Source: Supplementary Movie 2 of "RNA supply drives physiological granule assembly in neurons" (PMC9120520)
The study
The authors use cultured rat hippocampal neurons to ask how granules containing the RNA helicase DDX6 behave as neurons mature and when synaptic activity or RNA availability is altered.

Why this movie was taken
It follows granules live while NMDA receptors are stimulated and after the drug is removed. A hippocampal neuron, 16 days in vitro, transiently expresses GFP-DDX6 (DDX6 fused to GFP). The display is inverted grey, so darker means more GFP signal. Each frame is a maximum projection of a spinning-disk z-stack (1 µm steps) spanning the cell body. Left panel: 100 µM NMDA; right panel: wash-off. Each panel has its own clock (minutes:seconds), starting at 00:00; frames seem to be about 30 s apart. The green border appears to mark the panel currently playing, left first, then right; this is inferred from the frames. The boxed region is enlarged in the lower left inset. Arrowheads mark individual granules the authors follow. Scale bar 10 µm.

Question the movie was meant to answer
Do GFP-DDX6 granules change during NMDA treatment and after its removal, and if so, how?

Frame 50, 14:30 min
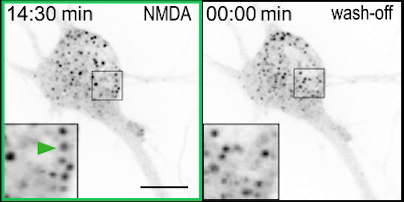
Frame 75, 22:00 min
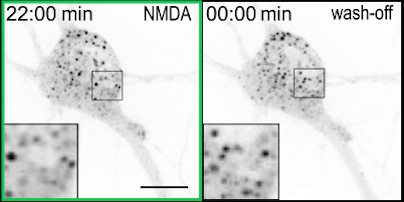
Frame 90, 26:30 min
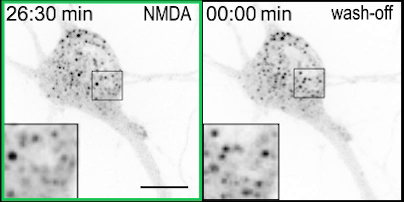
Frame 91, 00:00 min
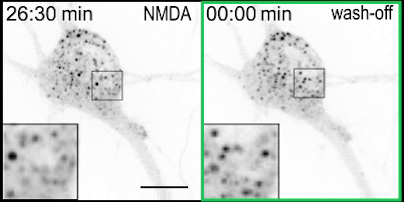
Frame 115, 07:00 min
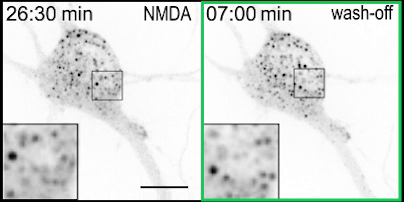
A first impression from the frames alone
Faded granules refill at the same sites, as if a residual core keeps their position. Seen: the two granules fade from about 17:00 of NMDA, one to about a third of its starting signal, and remain pale at the start of wash-off. They darken again at the same place, mainly within about a minute near 3:00 to 4:00 of wash-off, to roughly their original signal. Inference: DDX6 may be a client that leaves while an RNA or protein core stays, so granule identity could survive stimulation. The steep return also fits the granules coming back into the imaged depth.

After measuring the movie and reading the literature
Granule "refilling" after NMDA is probably refocusing
In one neuron, two RNA granules fade during NMDA and darken again near the same place after the drug is removed, but 16 of 67 other tracked granules fade during that same return, so a change in the imaged depth is more likely than refilling around a lasting core, although the movie cannot prove it.

What cannot be settled comes first: the movie is a one-colour projection, so neither depth nor a second granule component can be tested. The cause below is inferred, for two spots in one cell.

Seen: both spots beside the nucleus fade late in NMDA and are dark again soon after wash-off. The round one falls from 161 (frame 58) to 56-64 (frames 85-90), then climbs from 55 to 144 between about 02:29 and 03:59 of wash-off. The second is an elongated cluster whose peak halves while it widens; it starts returning within the first minute. The round one reappears 0.6-0.8 µm from its old place relative to a neighbour.

Surrounding granules weaken the refill story. During the return, 24 of 67 tracked granules brighten and 16 of 67 dim at least 1.5-fold, with only 10% net gain. Three dark granules nearly vanish as the pair appears. Reassembly should not erase granules. Two of two granules that had resisted NMDA also dip in the first wash-off frame and recover by frames 96-98 (133-84-137; 137-105-138), and the granule pattern correlates 0.54 across the wash against 0.84 before. I infer that the captured depth, or the cell's position in it, changed and then settled: about 60%.

Several results go against me. The resistant granules recover before the round one begins to rise, so a single global refocus does not fit. The sharpness score does not follow the return. Overall signal also drops slightly at the wash. Stacks reportedly span the cell body. Movie 1, without drug, shows comparable two-way change and many fade-and-return tracks. The round granule fades without widening before the wash, and late NMDA has 11 of 56 falling, 4 rising. Real loss and regain therefore stays at about 30%. A core distinct from DDX6 stays at about 5%: the dim remainder is itself GFP-DDX6.

The paper reports gradual disassembly and reassembly, and its review file suggests existing granules are modulated. Suppl. Fig. 2b, matched by eye, starts its wash-off about 7.5 minutes into the movie's, so it omits the refill and shows the pair already dark. In fly neurons Tyramine reversibly lowers DDX6/Me31B content in granules whose number is unchanged, and DDX6 is favoured there as scaffold, not client. Residual cores are known for stress granules.

Verdict: a real pixel change, probably a depth effect, of low interest. Raw z-stacks across the wash plus a second marker would decide it.

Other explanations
A. Real loss and regain of GFP-DDX6 by persisting granules (the authors' own reading). For: points (a), (b), (d), (f) above; risers exceed fallers (24 vs 16 of 67). Against: 16 of 67 fall together with the return; 2 of 2 resistant granules dip. About 30% as the main cause of the return; about 50% that it contributes to the round granule's fade (inference).
B. Residual core holds the position while DDX6 leaves as a client: a special case of A. Needs a second component in another channel: not available, untested. The dim 35-40% remainder is itself GFP-DDX6. About 5%, within A's 30%.
C. New granules nucleating nearby, or movement within the plane: about 10%. Position match is loose (0.6-0.8 µm). Cell-wide, 37% of f55 peaks match an f115 peak within 2 px (chance 13%; 64% vs 17% for f5-f55). The recognisable pair argues against.
D. Bleaching or display scaling: not the main cause; other granules hold or rise while these fade.
E. Box line or compression: the pair is visible clear of the line, though only a few pixels above it.

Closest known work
Nearest: PMC9120520 (source, opened in passages): same movie, reports disassembly/reassembly and suggests in review that existing granules are modulated. Left over: the same-site refill of this pair, and the untested core.
PMC8064753 (opened in passages): in fly brain neurons Tyramine reversibly decondenses Imp and partly Me31B/DDX6; the number of Me31B-positive granules is unchanged while partitioning falls and recovers. Differs: fly, other ligand, recovery judged in fixed tissue; favours DDX6 as scaffold and Imp as client, opposite to the finding.
PMC5014549 (opened in passages): stress granules lose a shell before stable cores clear. Same idea of a core; different granule, no same-site refill in passages read.
PMC10847504 (opened in passages): NMDA raises dendritic and lowers somatic DDX6; cites the source; passages read do not follow single granules.

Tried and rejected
In-plane drift within panels: at most 0.3 px estimated, but static label and box bias this. No gradient of rise versus fall across the cell (correlations with x or y at most 0.27), so tilt is not shown; that run included box-line and inset points, corrected in a check. Two-way exchange as proof of refocusing: rejected as sufficient, because Movie 1 shows it without drug. Sharpness as a focus readout: inconclusive, it does not follow the return. Wash-off gaussian fits of the pair are contaminated by neighbour or box line (round volumes 1153-7888) and were not used. Fade-and-return counts: NMDA 6 of 109 tracks, wash-off 15 of 90, Movie 1 14 and 13 of 50.

